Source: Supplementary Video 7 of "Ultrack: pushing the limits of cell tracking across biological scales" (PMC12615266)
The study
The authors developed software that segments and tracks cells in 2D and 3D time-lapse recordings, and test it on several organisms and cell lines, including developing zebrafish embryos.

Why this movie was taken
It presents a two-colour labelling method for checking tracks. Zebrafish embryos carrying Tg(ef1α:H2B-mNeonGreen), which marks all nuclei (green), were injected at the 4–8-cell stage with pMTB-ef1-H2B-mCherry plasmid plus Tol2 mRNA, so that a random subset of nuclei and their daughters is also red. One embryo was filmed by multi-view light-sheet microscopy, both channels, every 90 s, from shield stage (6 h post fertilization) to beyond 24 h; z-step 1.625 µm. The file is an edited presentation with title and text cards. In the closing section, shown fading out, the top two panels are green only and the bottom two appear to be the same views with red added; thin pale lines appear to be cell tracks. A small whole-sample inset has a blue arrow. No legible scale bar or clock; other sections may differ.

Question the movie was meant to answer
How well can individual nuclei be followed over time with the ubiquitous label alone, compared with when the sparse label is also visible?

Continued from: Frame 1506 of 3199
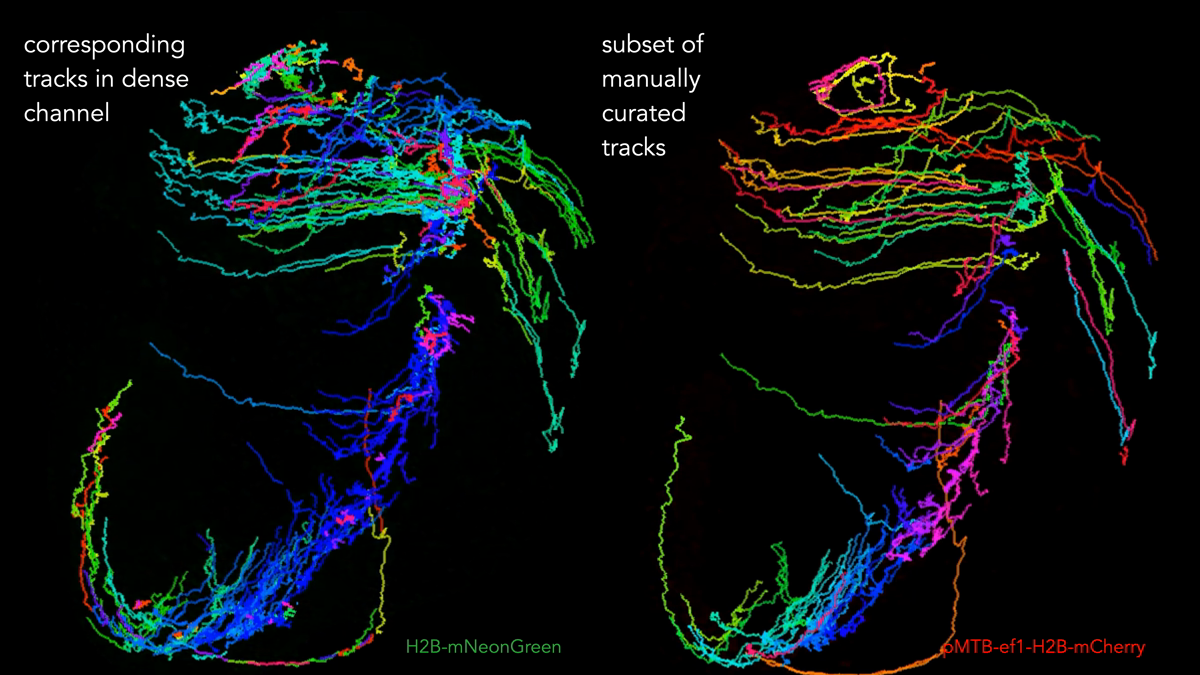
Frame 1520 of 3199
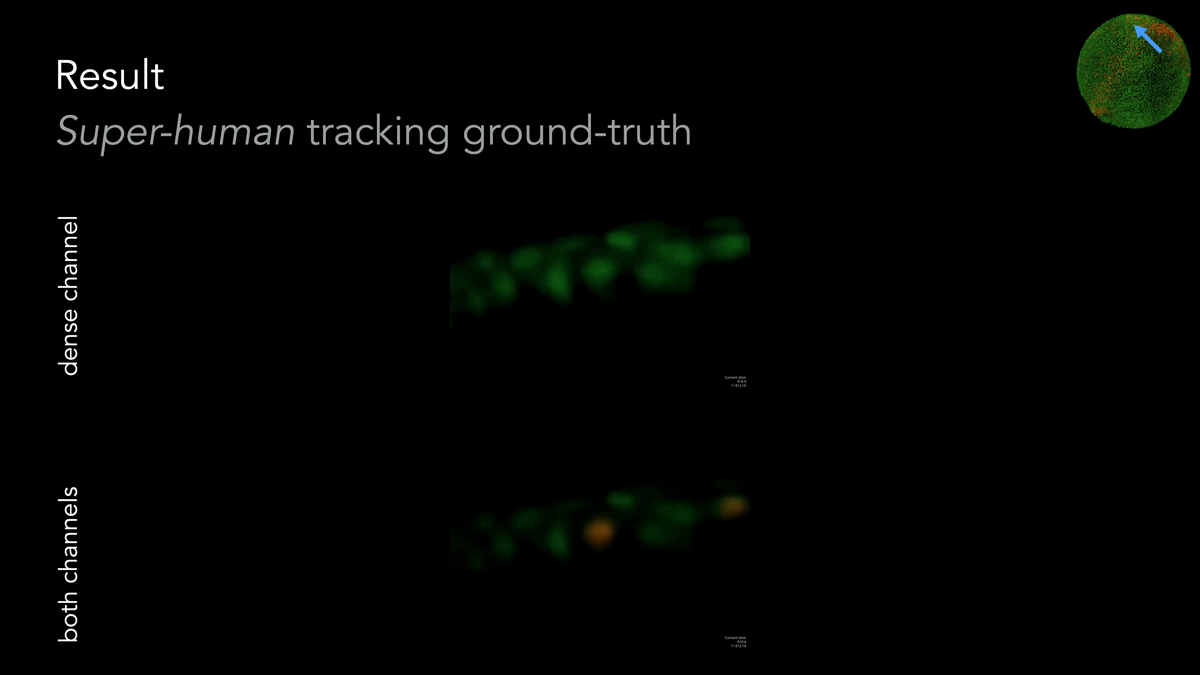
The film has returned from the finished tracks, which had stopped growing, to the early embryo, and now shows a thin strip of tissue at single-nucleus scale. The round inset indicates a gastrula-like stage before the axis forms, so the embryo itself has not reversed. Cells in the strip lie roughly two or three deep, with dark space on both sides. It is probably a section through the cell sheet, with yolk on one side, though which side cannot be read.

mNeonGreen nuclei touch or blur together, making borders between neighbours at different depths uncertain; optical blur probably adds to this. Only two nuclei also carry mCherry, one in the deeper-hanging part of the strip and one at its cropped end. Each coincides with an mNeonGreen nucleus that is otherwise unremarkable among its neighbours, as expected for mosaic inheritance. Their separation makes them good identity checks here, unlike the crowded cord. No cell movement or division is visible yet; the brightening is a fade-in.

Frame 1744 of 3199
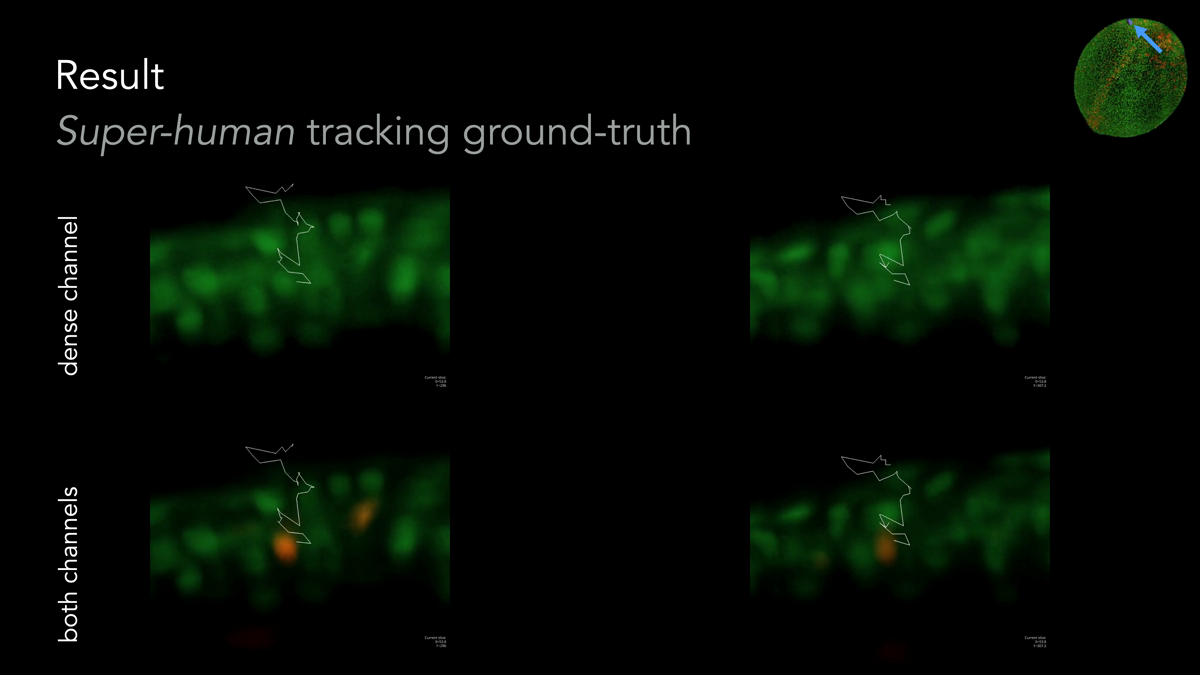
The tracked mCherry cell divides, and its presumed daughters are then followed while the tissue around them thickens. Its nucleus first stretches into an elongated mass, consistent with chromosomes separating. H2B stays on the chromatin, so both daughters should remain labelled, though the two chromatin masses are not clearly resolved before playback pauses. In mNeonGreen alone this division barely stands out among its blurred neighbours, making it an easy place to lose a branch of the lineage.

The daughters' jagged tracks look almost alike, as expected if the sisters stay close and are carried together. The tissue grows from two or three nuclei deep to perhaps five or six, while the whole embryo lengthens and its mCherry band narrows. Convergence and stacking of cells probably drive this, with division contributing. The tracks' early parts now lie near or beyond the outer surface, so the cells or the whole tissue have shifted.

A faint mCherry patch beneath the tissue, with little mNeonGreen, could be a yolk syncytial nucleus, suggesting that side faces the yolk.

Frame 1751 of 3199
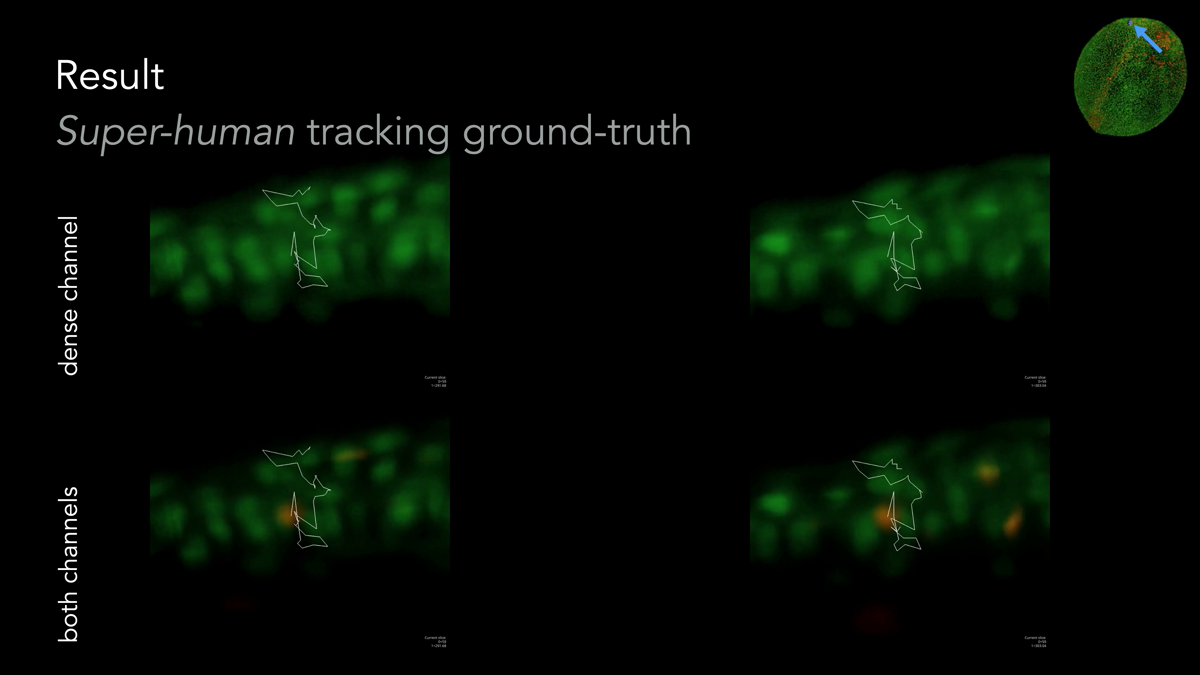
The tracked daughters are carried outward with the surrounding tissue rather than migrating through it. Both mCherry nuclei rise by a similar amount, the lower edge of the cell layer shifts the same way, and so does the faint mCherry patch beneath. Both tracks also gain nearly the same sharp spike. A shift shared by sisters, neighbours and that presumed yolk syncytial nucleus points to bulk tissue movement or sample drift, weakening active cell crawling as the cause of the jagged paths.

An mCherry neighbour beside the sisters probably divides at the same time. Next to one daughter, its nucleus is replaced by two thin, roughly parallel bars resembling separating anaphase chromosomes, of which only the outer one stays in that section. The section through the other daughter then shows two mCherry nuclei in a similar arrangement, as expected if both sections cut the same dividing cell from slightly different planes. Division within this labelled patch adds to crowding and to the number of similar mCherry nuclei. In mNeonGreen, neither tracked daughter stands out from its packed neighbours, some elongated across the layer, so identity still rests largely on mCherry.

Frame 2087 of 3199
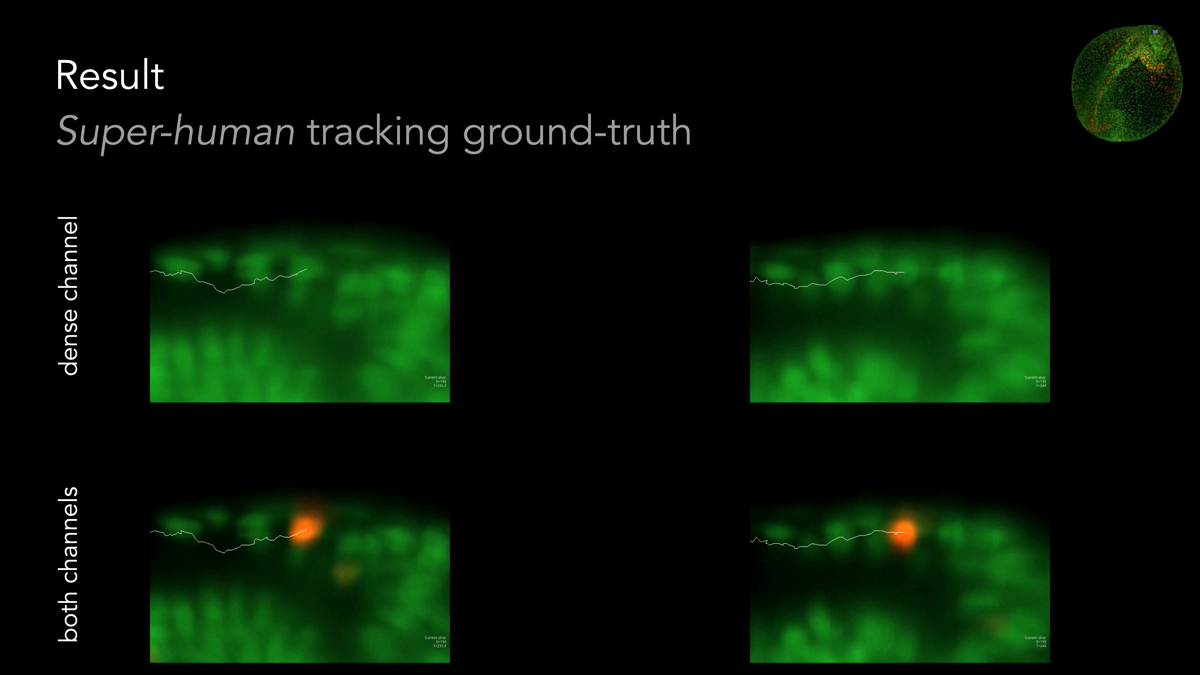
The sister cells are being carried along the embryo surface as the head axis builds up beneath them. Their tracks turn from jagged to long and smooth, first running inward and then almost parallel to the surface, as the whole embryo gathers its dense axis. Meanwhile the surrounding sheet thins from several nuclei deep to one or two. A thick tissue then enters below and beside it across a dim gap, ending as a palisade of elongated nuclei typical of neuroepithelium, so probably brain or eye. The sisters therefore probably lie in overlying ectoderm, although the moving section could make some of this change.

Convergence explains the coordinated travel, but embryo turning would add to both tracks. The sisters differ only slightly, one dipping and then rising. No further division is evident, and both mCherry nuclei brighten, perhaps from continued H2B-mCherry production or a shallower position. In mNeonGreen, neither stands out at its track end even in this thinner layer, so mCherry still anchors identity.

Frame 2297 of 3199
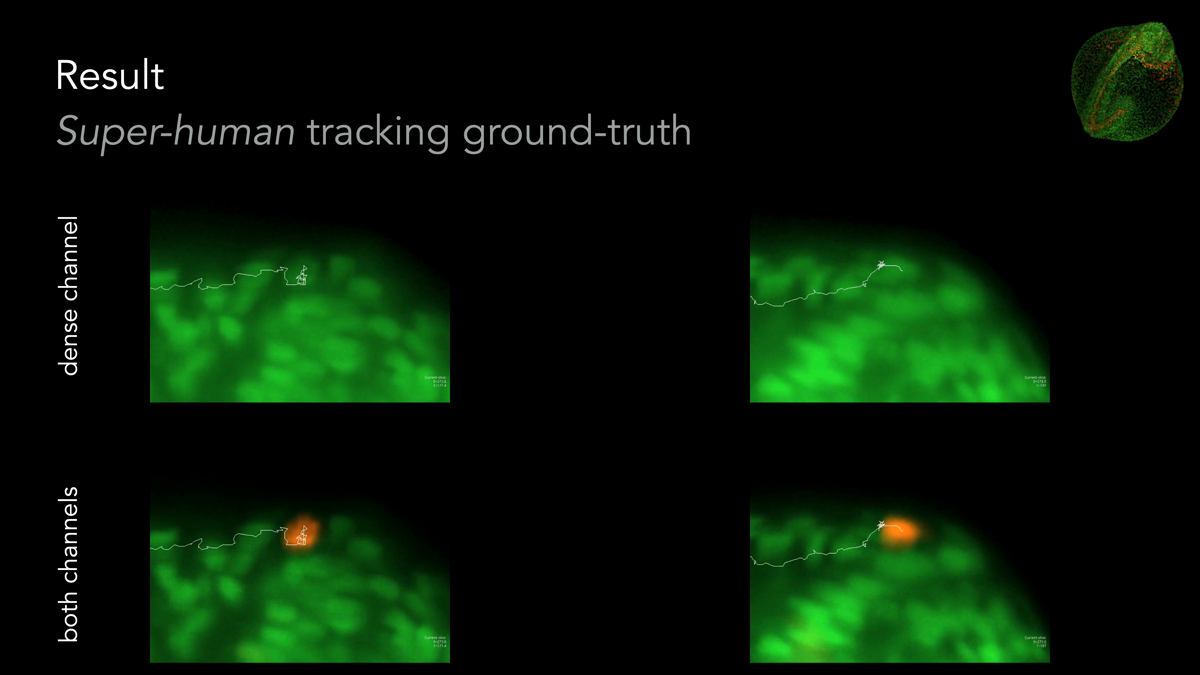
The sisters stop travelling with the converging tissue and settle near the surface of the head, where they now move only locally. Both tracks first keep advancing along the surface, then diverge: one sister rises outward while the other stays nearly level before a small inward step. Both paths then tighten into knots no larger than about a nucleus, although the riser finally takes a short step sideways. Jostling between neighbours probably adds to centroid error in these knots. The shared slowing fits convergence ending here, and the divergence suggests local shaping now matters more than bulk transport.

The dim gap beneath them fills with crowded nuclei, under the riser first. The brain or eye tissue probably thickens and presses against its covering, matching the more prominent head, though the moving section could contribute. Superficial ectoderm remains likeliest for the riser, but the other sister's layer is less clear.

Neither sister visibly divides again. In mNeonGreen, the closing gap removes a useful landmark, so mCherry matters more for identity, even though the cells move less.

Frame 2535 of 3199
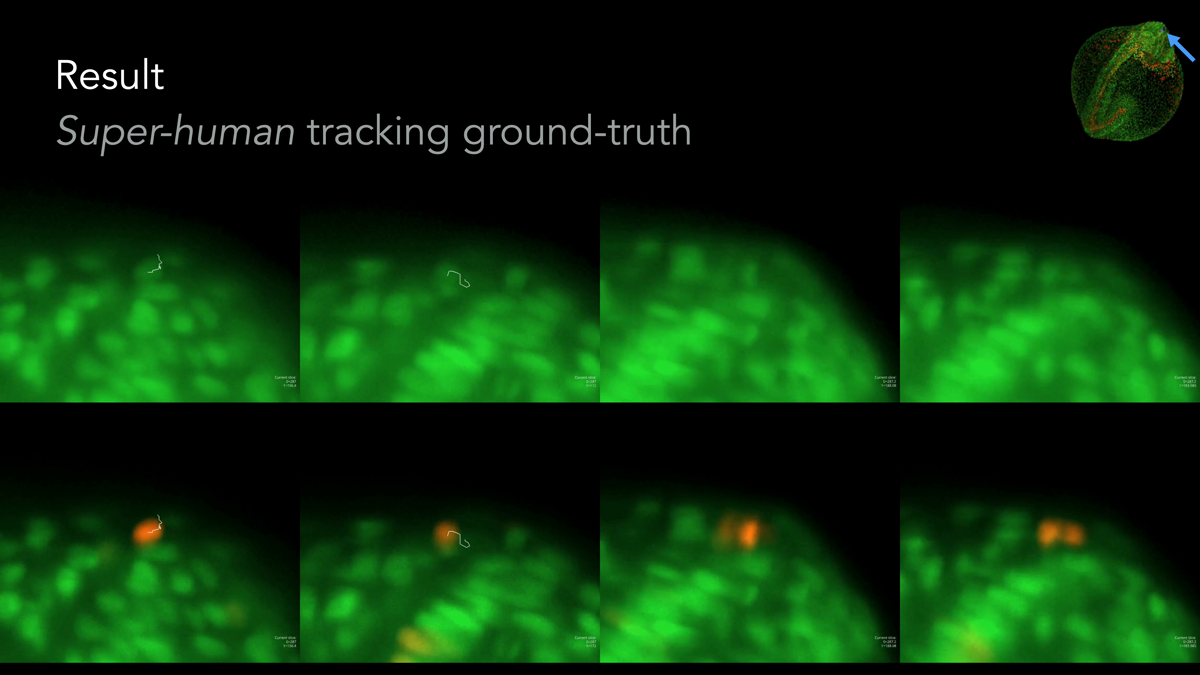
Both sisters divide again in turn, giving four mCherry granddaughters near the head surface. The nearly level sister goes first, so the tight knot I read as local jostling led straight into a division, marked where it ended. The riser turns inward, its nucleus rounds up, and its daughters then appear as two adjacent mCherry masses. The first number in each slice readout advances identically in all sections and so probably counts time points. It puts the second division only about 12 points after the first, or roughly 18 minutes at 90 s each, against about 260 points, or six and a half hours, since their mother divided. The sisters therefore kept similar but not locked cell cycles. Only one division each from gastrulation to head formation fits the cycle lengthening known after the early cleavages.

The riser's daughters lie side by side along the surface, so this division probably keeps both in the outer layer. The first pair has already separated: each daughter sits alone in its section, over different deep tissue, one above an elongated-nucleus palisade, and their short tracks differ in shape.

In mNeonGreen, the riser's paired daughters merge with their neighbours, so branching here still depends on mCherry.

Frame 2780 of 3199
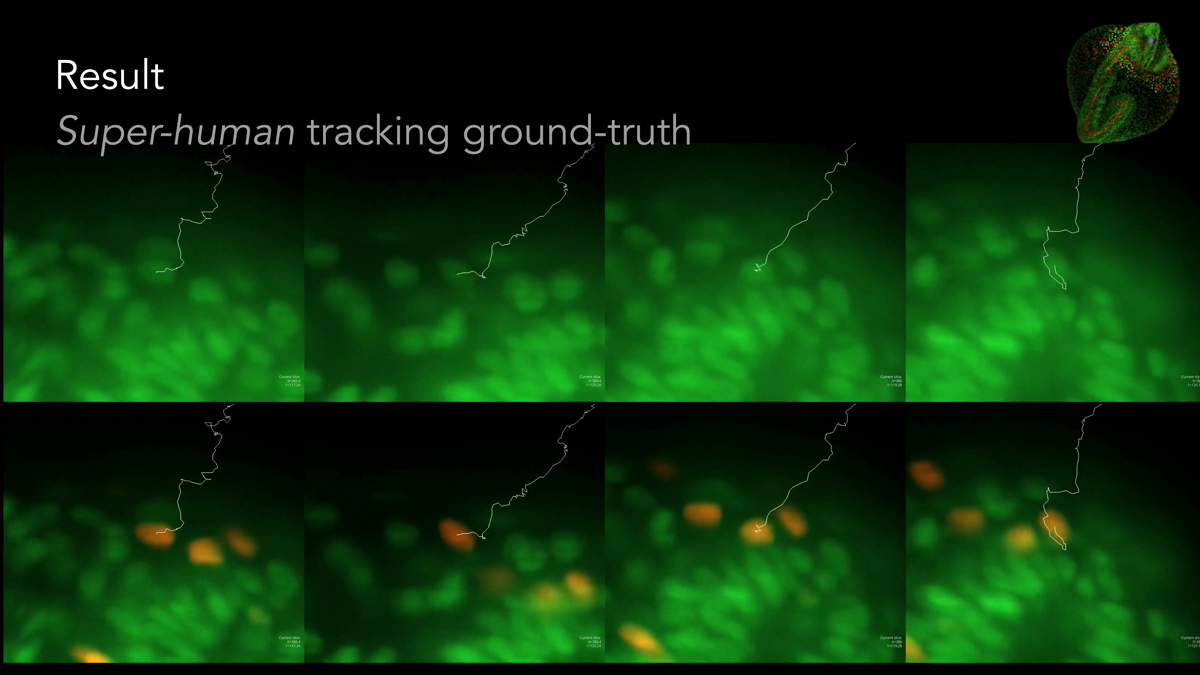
The four granddaughters are carried inward and sideways with the head covering and come to lie in one row, as the deep tissue organizes beneath them. One of the first pair takes an early, straight sideways run; all four paths then share a long inward course whose beginnings lie outside the present surface. Such agreement favours head bending or growth, or embryo turning, over independent crawling.

The extra mCherry nuclei entering each section are, near the end, mostly the tracked cells themselves. Three of the four sections show the same chain of four nuclei, in the same spacing, each centred on a different member, and the fourth fits the end of that chain. Their section planes also draw together. The two daughters of each sister stay next to each other, so the clone remains a compact family, while the riser's daughters, first touching, now lie about a nucleus apart. Blurred masses that split are probably family members passing at different depths rather than another division. One riser daughter finally doubles back locally, while its cousins do not.

The outer nuclei become rounder and more widely spaced, above tightly packed elongated nuclei probably belonging to brain or eye neuroepithelium. Some unlabelled nuclei lie outside the tracked cells, so superficial ectoderm is less secure; loose head mesenchyme is possible. Wider spacing makes some cells recognizable by mNeonGreen alone, whereas four similar mCherry relatives in a row can now be confused with one another.

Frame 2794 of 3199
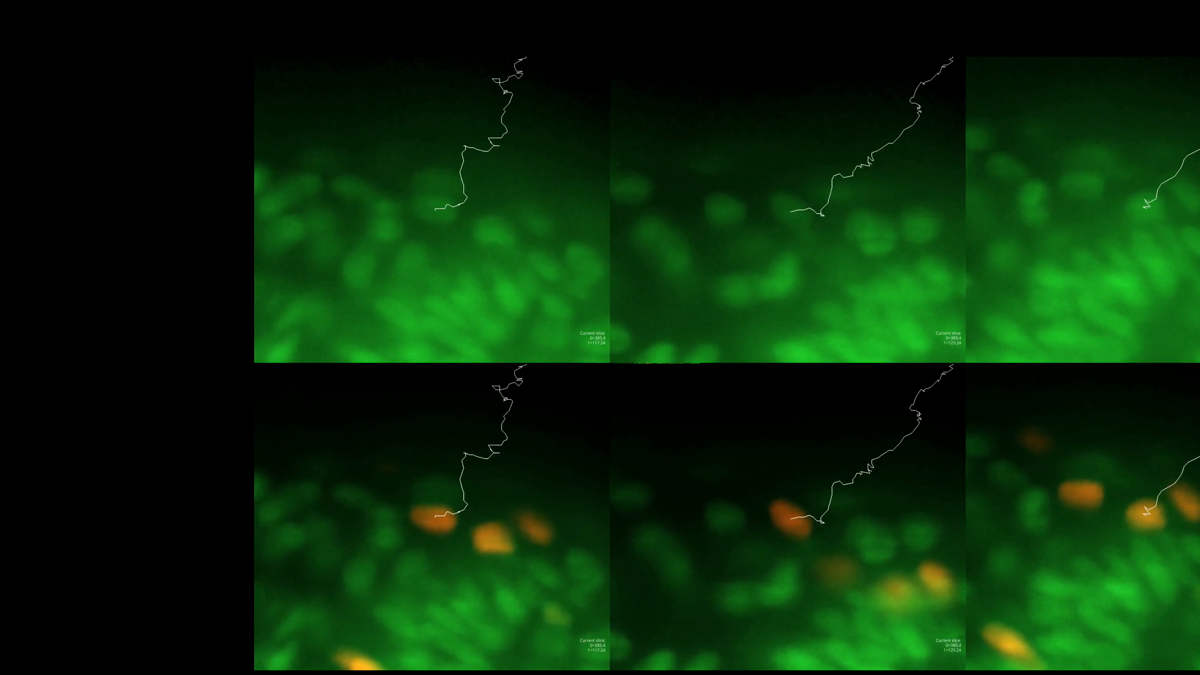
The embryo does not develop further here: every nucleus keeps its shape and neighbours, and the tracks do not lengthen while the sections are enlarged and slid across, so this is a held moment rather than cells coming to rest.

The held view does refine one point. The granddaughter with two mCherry neighbours on one side has a dim nucleus lacking mCherry directly on its outer face. This cell is therefore probably not outermost either, so the doubt about superficial ectoderm extends to it; deeper ectoderm or loose head mesenchyme remain possible, and depth blur could make the two overlap.

In mNeonGreen alone, its track ends at the inner edge of that outer neighbour, where its own nucleus is hard to separate. For this cell, the wider spacing I credited with making some cells recognizable is not enough, and mCherry still settles which nucleus is being followed.

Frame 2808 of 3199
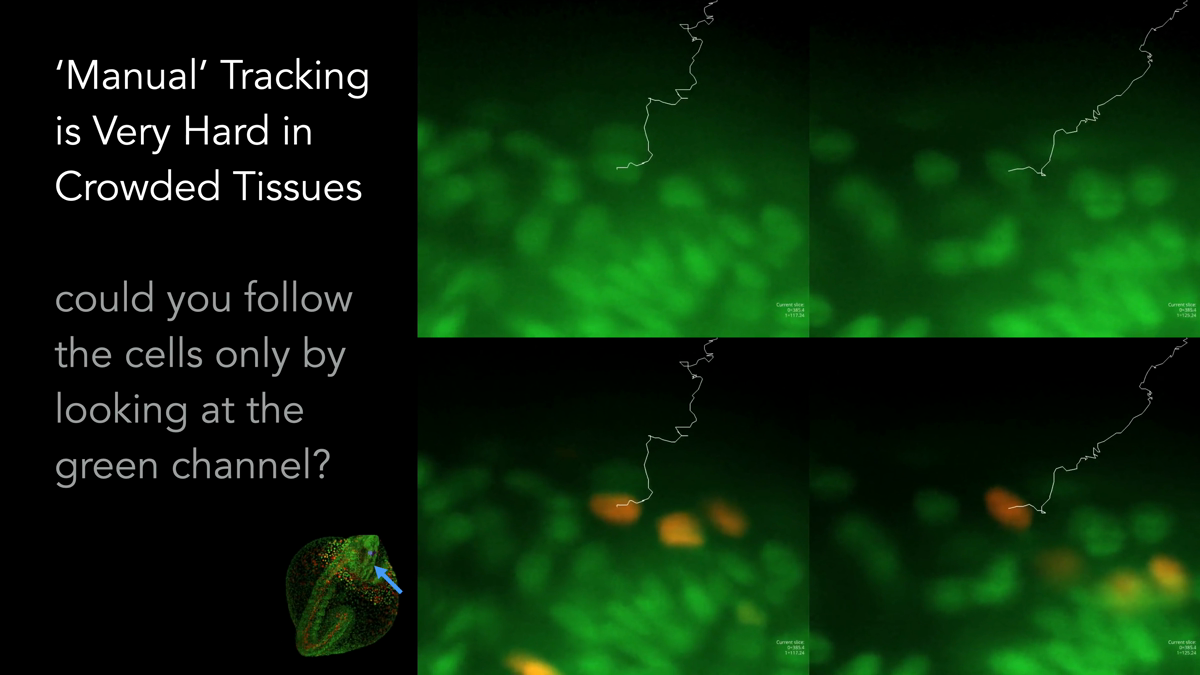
The embryo stays on the same held moment: neither the nuclei nor the track ends move relative to their neighbours while the sections are enlarged. The returning whole-embryo view shows what development has produced by now. A raised head leads into a trunk with a row of somite-like blocks, whose tail folds back around the yolk, and the arrow points into the head. This supports placing the granddaughters there, but does not settle between deeper ectoderm and loose mesenchyme.

The two granddaughters in full view are the first-dividing sister's daughters. At this moment both are rich in mCherry relative to mNeonGreen, slightly more so than the two mCherry nuclei beside one of them. Those neighbours are probably their cousins, which should carry the same integrated copies, so the small difference more likely reflects depth, overlap with unlabelled nuclei or expression noise than ancestry. In mNeonGreen, both are faint or merged with adjacent nuclei, even though the second has open space around it. Crowding is therefore not the only obstacle: a weak nuclear signal also hides a cell, leaving mCherry to fix its identity.

